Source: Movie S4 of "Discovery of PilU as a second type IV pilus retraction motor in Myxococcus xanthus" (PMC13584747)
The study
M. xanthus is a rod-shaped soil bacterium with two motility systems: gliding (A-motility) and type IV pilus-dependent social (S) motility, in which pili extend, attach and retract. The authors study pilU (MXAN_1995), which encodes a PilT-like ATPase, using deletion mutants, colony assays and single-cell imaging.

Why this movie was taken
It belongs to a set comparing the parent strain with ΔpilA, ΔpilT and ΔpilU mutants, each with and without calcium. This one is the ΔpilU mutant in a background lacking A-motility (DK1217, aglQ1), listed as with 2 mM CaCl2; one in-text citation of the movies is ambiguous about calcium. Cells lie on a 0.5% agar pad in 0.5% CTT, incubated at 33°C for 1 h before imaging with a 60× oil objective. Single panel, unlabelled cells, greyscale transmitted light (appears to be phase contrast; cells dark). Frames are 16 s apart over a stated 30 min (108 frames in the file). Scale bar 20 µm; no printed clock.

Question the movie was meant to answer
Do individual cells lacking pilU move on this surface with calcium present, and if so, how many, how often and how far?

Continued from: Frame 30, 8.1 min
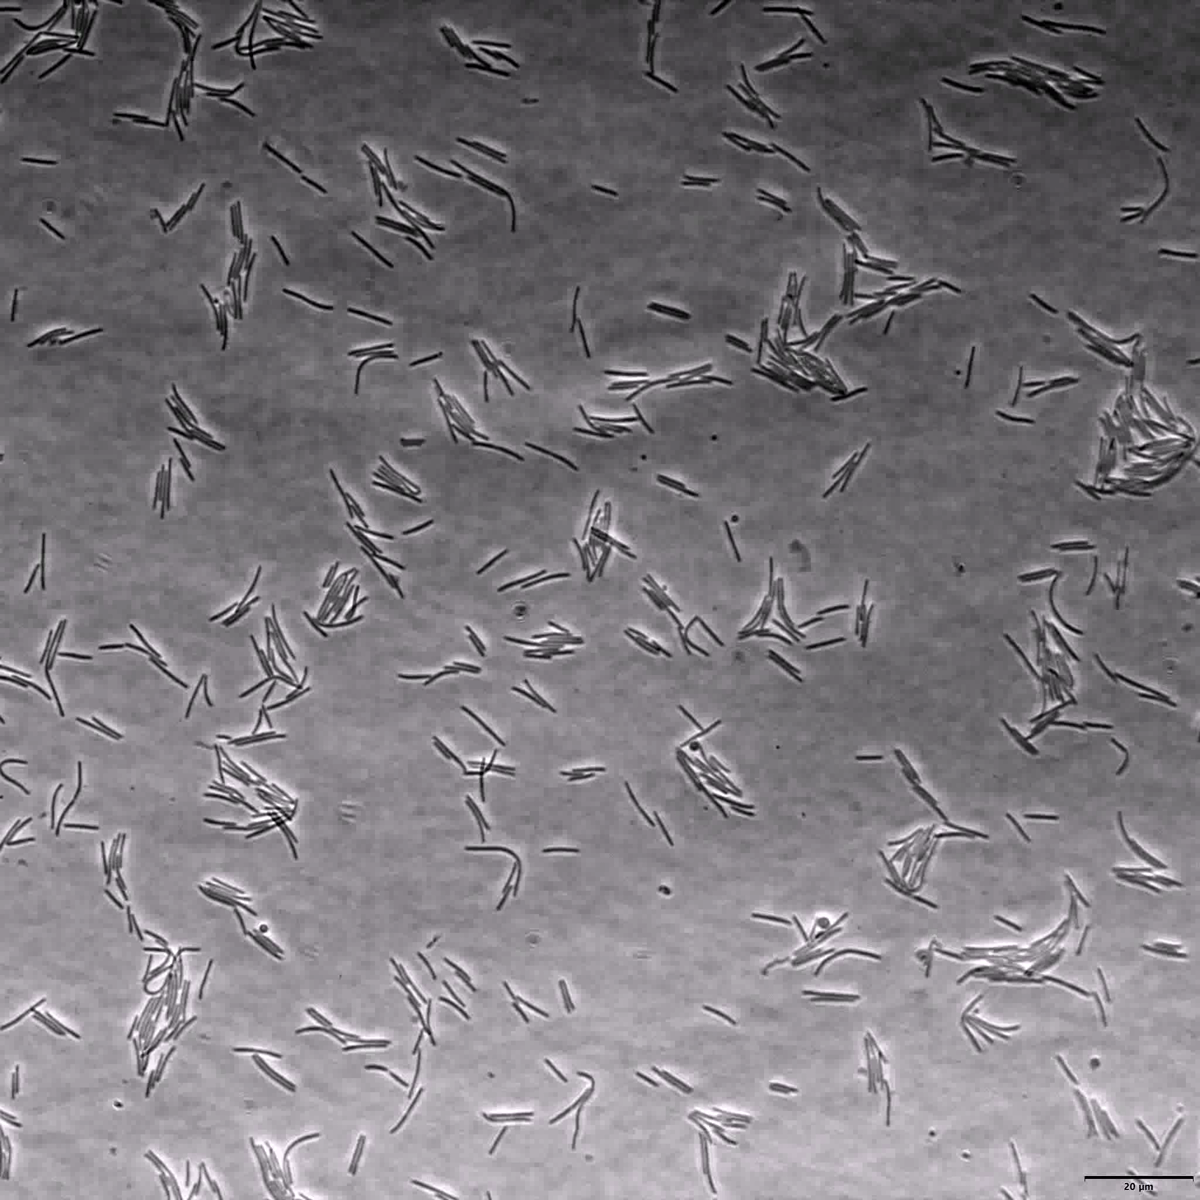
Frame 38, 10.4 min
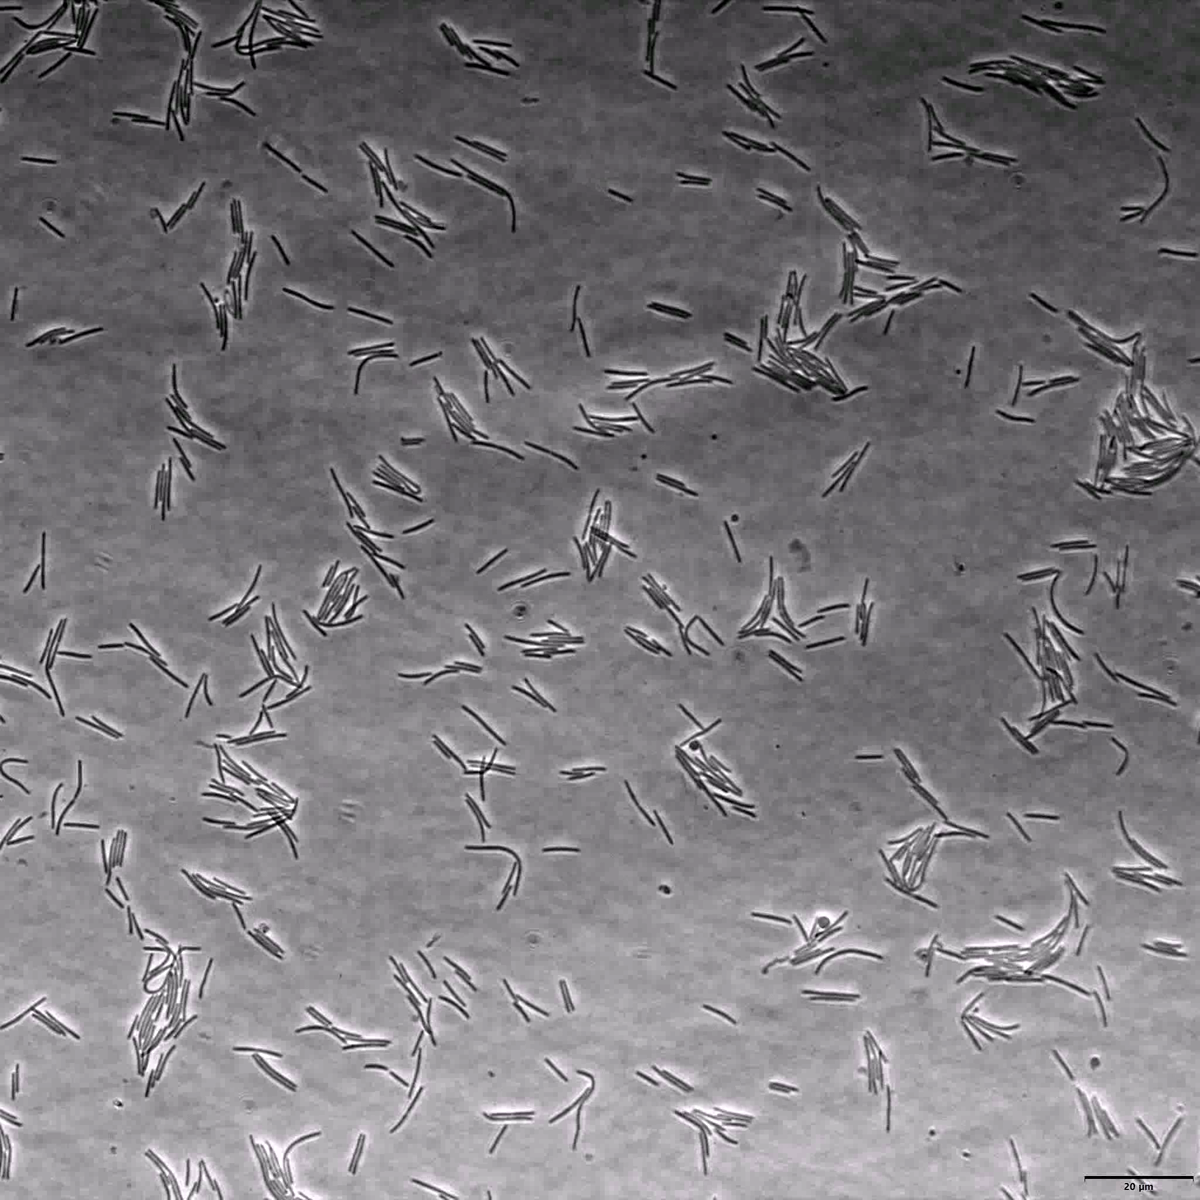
A few ΔpilU cells make new moves over these 2.3 minutes. The lone short rod creeps steadily on, gaining about 3 µm along its axis in steps of about half a micrometre or less per frame, with nothing touching it. It keeps the direction it took after its reversal. Meanwhile the nearest pair shifts about 1 µm toward it, mainly because one of its rods slides along the other. A shared current would not easily drive these cells toward each other. Pilus retraction, probably by PilT alone, is favoured, and a pilus caught on the other party's surface or exopolysaccharide could draw both in, though about 8–11 µm separates them and independent movement is possible.

Other moves occur at contacts: one rod about 10 µm long slides and swings roughly 4 µm out of a small group, and a small raft slides about 3 µm lengthwise, away from the chain beside it. Pili or neighbours' pushing could contribute there. Most rods, rafts and chains still hold position.

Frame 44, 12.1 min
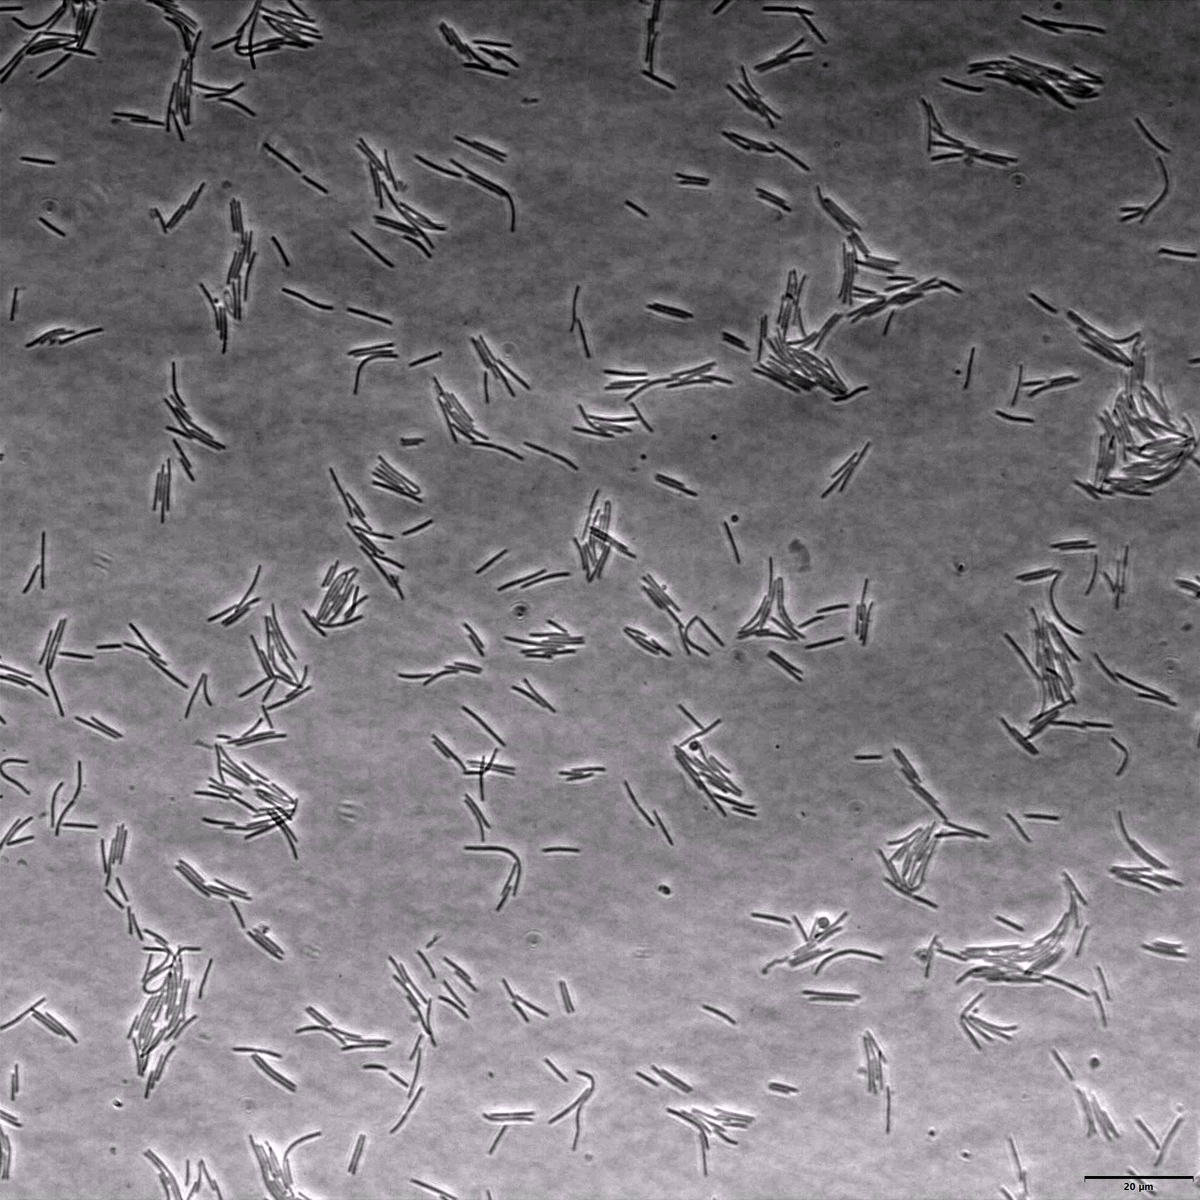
Most ΔpilU cells stay anchored, but the lone short rod gives the best evidence yet for pulling. It gains about 4 µm with no cell touching it, while the nearest pair now holds still. It has followed one course since its reversal, covering about 10 µm, or two body lengths, in roughly six minutes. Here it also turns by about 10°, away from a straight approach to the pair, as a cell would if its pilus found a new anchor. Successive cycles of pilus extension, attachment and retraction, probably driven by PilT, explain reversal, repeated axial advance and turning more easily than release from sticky agar, although a local liquid current is not excluded.

Cells within groups adjust too. In one small raft, rods slide lengthwise past their partners by about 1–2 µm, mostly early, and then stay put; in a fan-shaped raft, a rod protrudes slightly further. Cohesion, neighbours' pushing or pili could all contribute there. Losing PilU therefore probably does not abolish pulling, although the progress is slow, averaging about 2 µm per minute in this most active lone cell.

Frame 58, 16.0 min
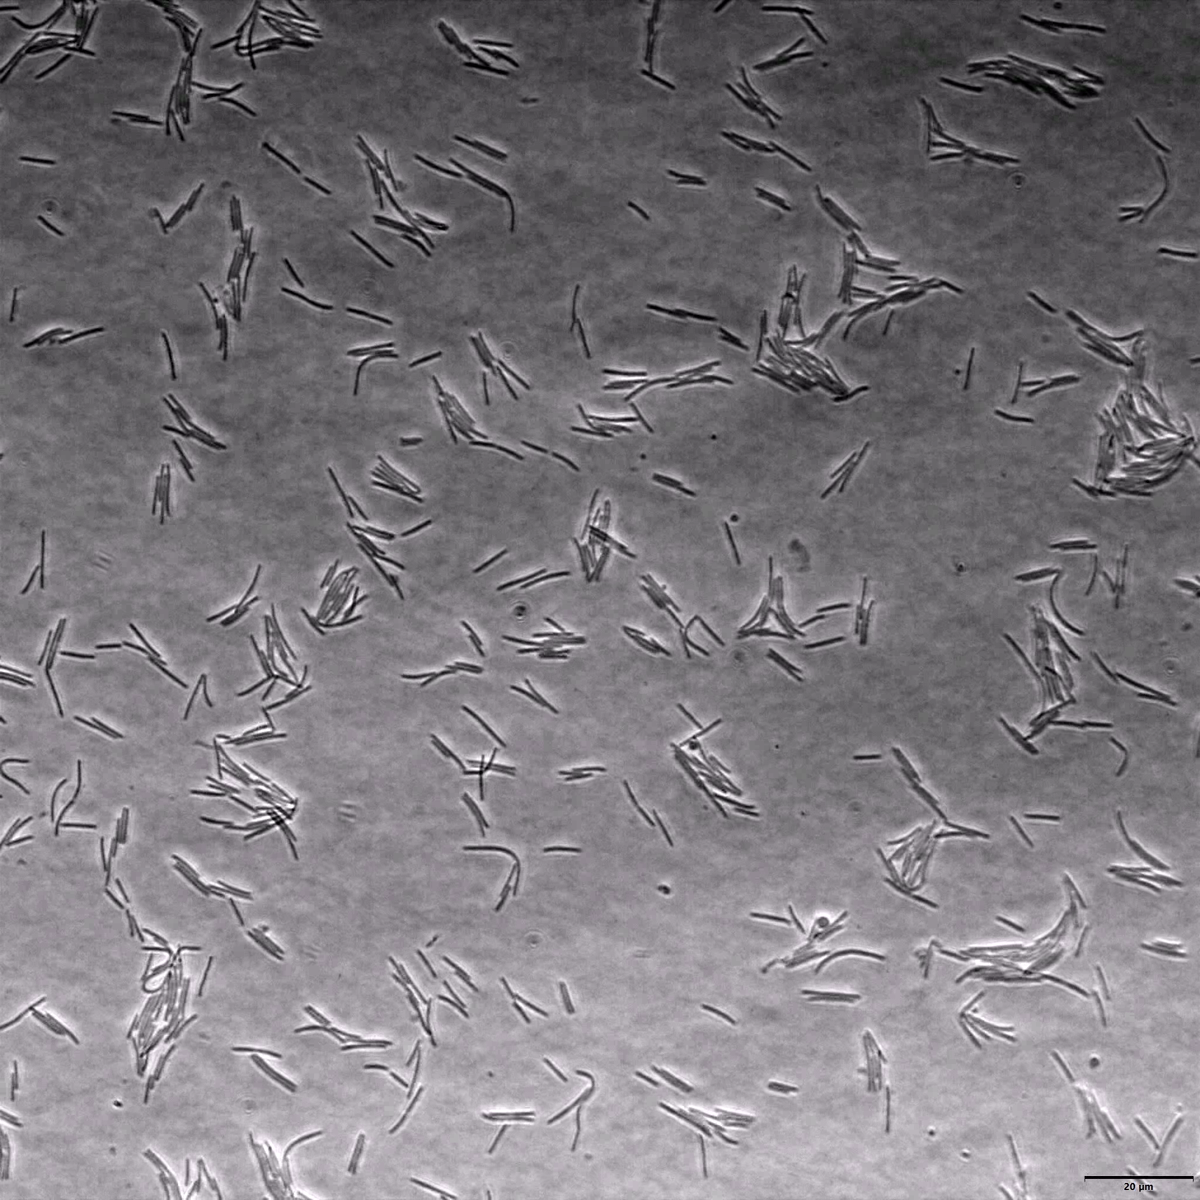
A few ΔpilU cells again make moves approaching a body length while most of the population stays anchored. A lone short rod advances about 4 µm along its axis and stops with its leading pole beside another rod, which hardly moves. Pulling on a pilus attached to that neighbour's exopolysaccharide would explain both the direction and the end point, though a chance encounter is also possible. A second rod slides about 5 µm lengthwise away from a small chain, leaving the chain in place and ending alone. Together these moves favour occasional retraction, probably by PilT, without showing the pili.

Two rods lying side by side slide past each other by about 4 µm until they overlap only at their ends; a pilus or release of adhesion could do that. A long rod of roughly 10 µm now shows a gap near its middle, with both halves almost in place. That is probably daughter separation after division, not motility.

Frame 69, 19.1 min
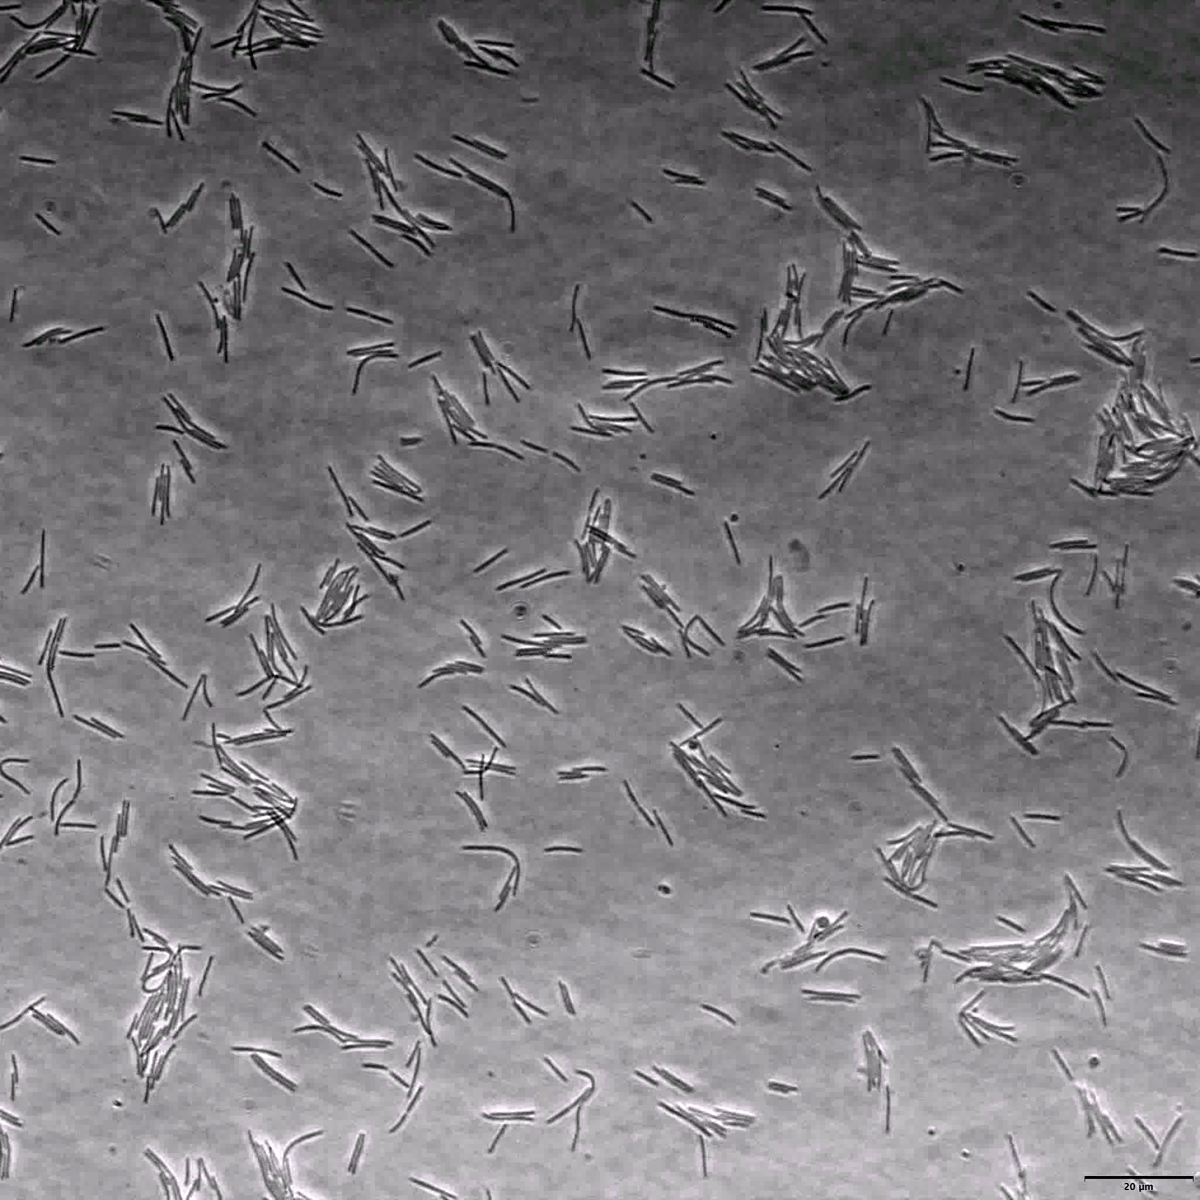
A few ΔpilU cells again take short, mostly axial moves while the bulk of the population stays anchored. The best test is a lone rod about 10 µm long that slides about 3–4 µm nearly along its axis, away from the small group it came from, with nothing touching it and that group holding still. It creeps forward by less than a micrometre per frame throughout the three minutes, so this is slow progress over many frames. Growth is far slower than this. Repeated small pulls by pili at the leading pole, probably retracted by PilT alone, fit, as does slow retraction against strong adhesion; a single release from the agar does not.

Other moves happen between neighbours. In a small loose chain, an end rod draws in by about 3–4 µm within the first minute, and the compacted cluster then keeps its shape. Two end-to-end groups also come to overlap. Cells pulling on pili bound to a neighbour's exopolysaccharide could do this, but cohesion could too. Elsewhere, one rod slips about 2 µm away from its end-to-end partner. Both slow creeping and quick moves followed by stillness therefore occur.

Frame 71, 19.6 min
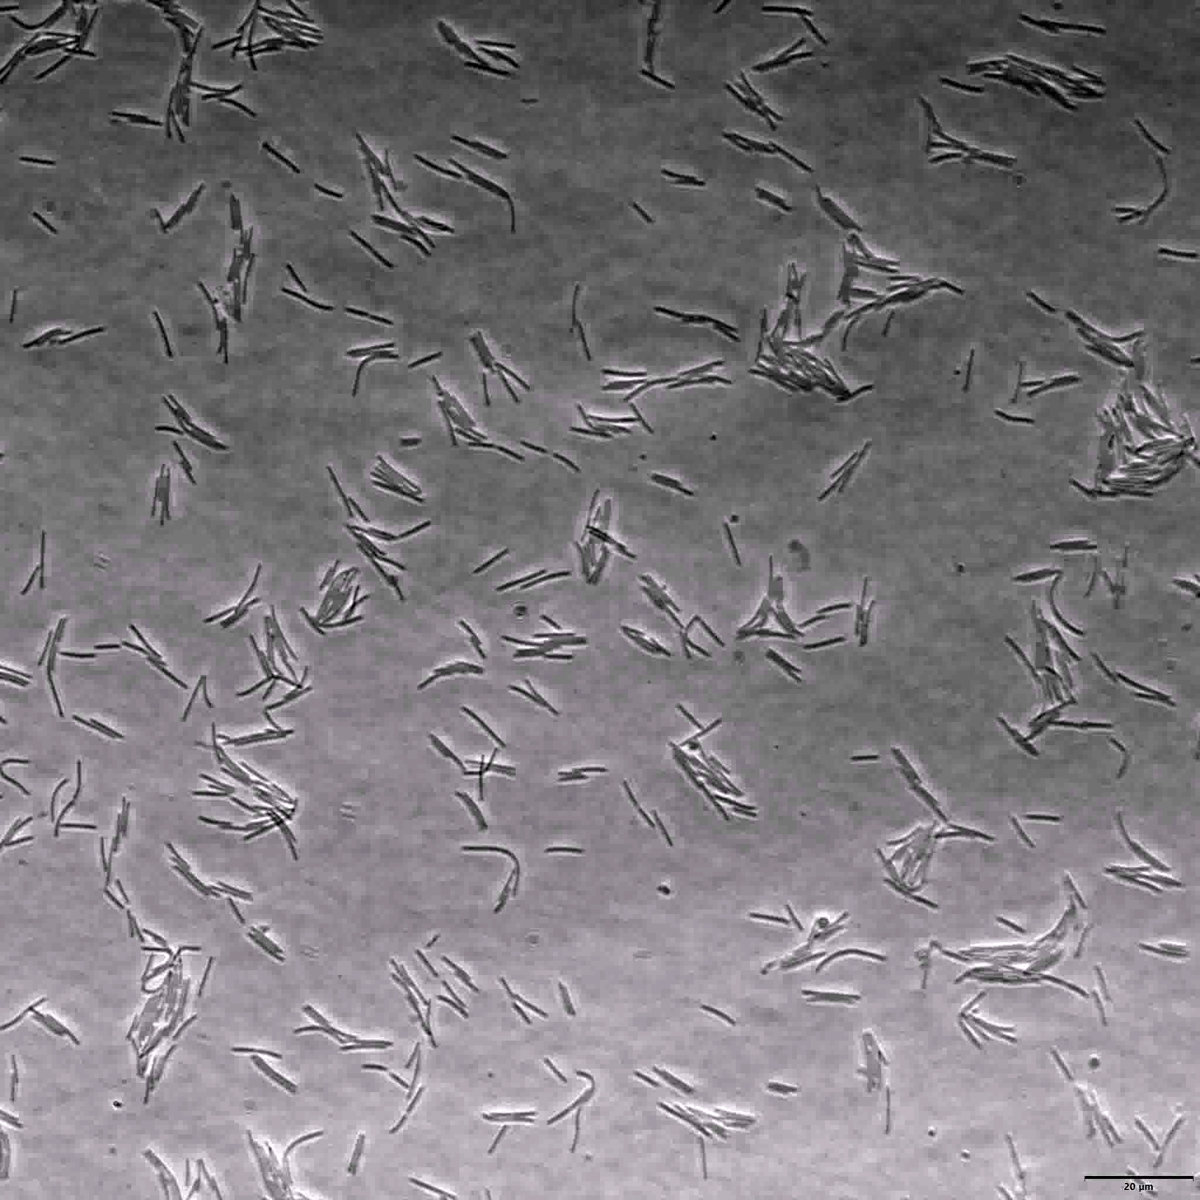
The ΔpilU cells make one quick set of contact moves, all within the first 16 s, and then rest. In the small chain whose two groups have just come to overlap, beside the largest central raft, two rods slide past each other lengthwise: one backs along the chain and the other pushes out, each by about 1 µm, so they end less overlapped. In a compact, elongated raft, a rod protruding from one end draws in toward its partners by roughly 1–1.5 µm and stays there, and a rod in another raft slides a similar distance. Pili bound to a neighbour's exopolysaccharide and retracted, probably by PilT, could draw cells past one another, but so could cohesion or stored bending being released; the groups are too crowded to choose.

Isolated rods, the cells that best test for pulling, shift by about half a micrometre or less. The long lone rod creeps slightly further in its usual direction, without a clear step. Such a short rest cannot show whether losing PilU lengthens the waits between pulls.

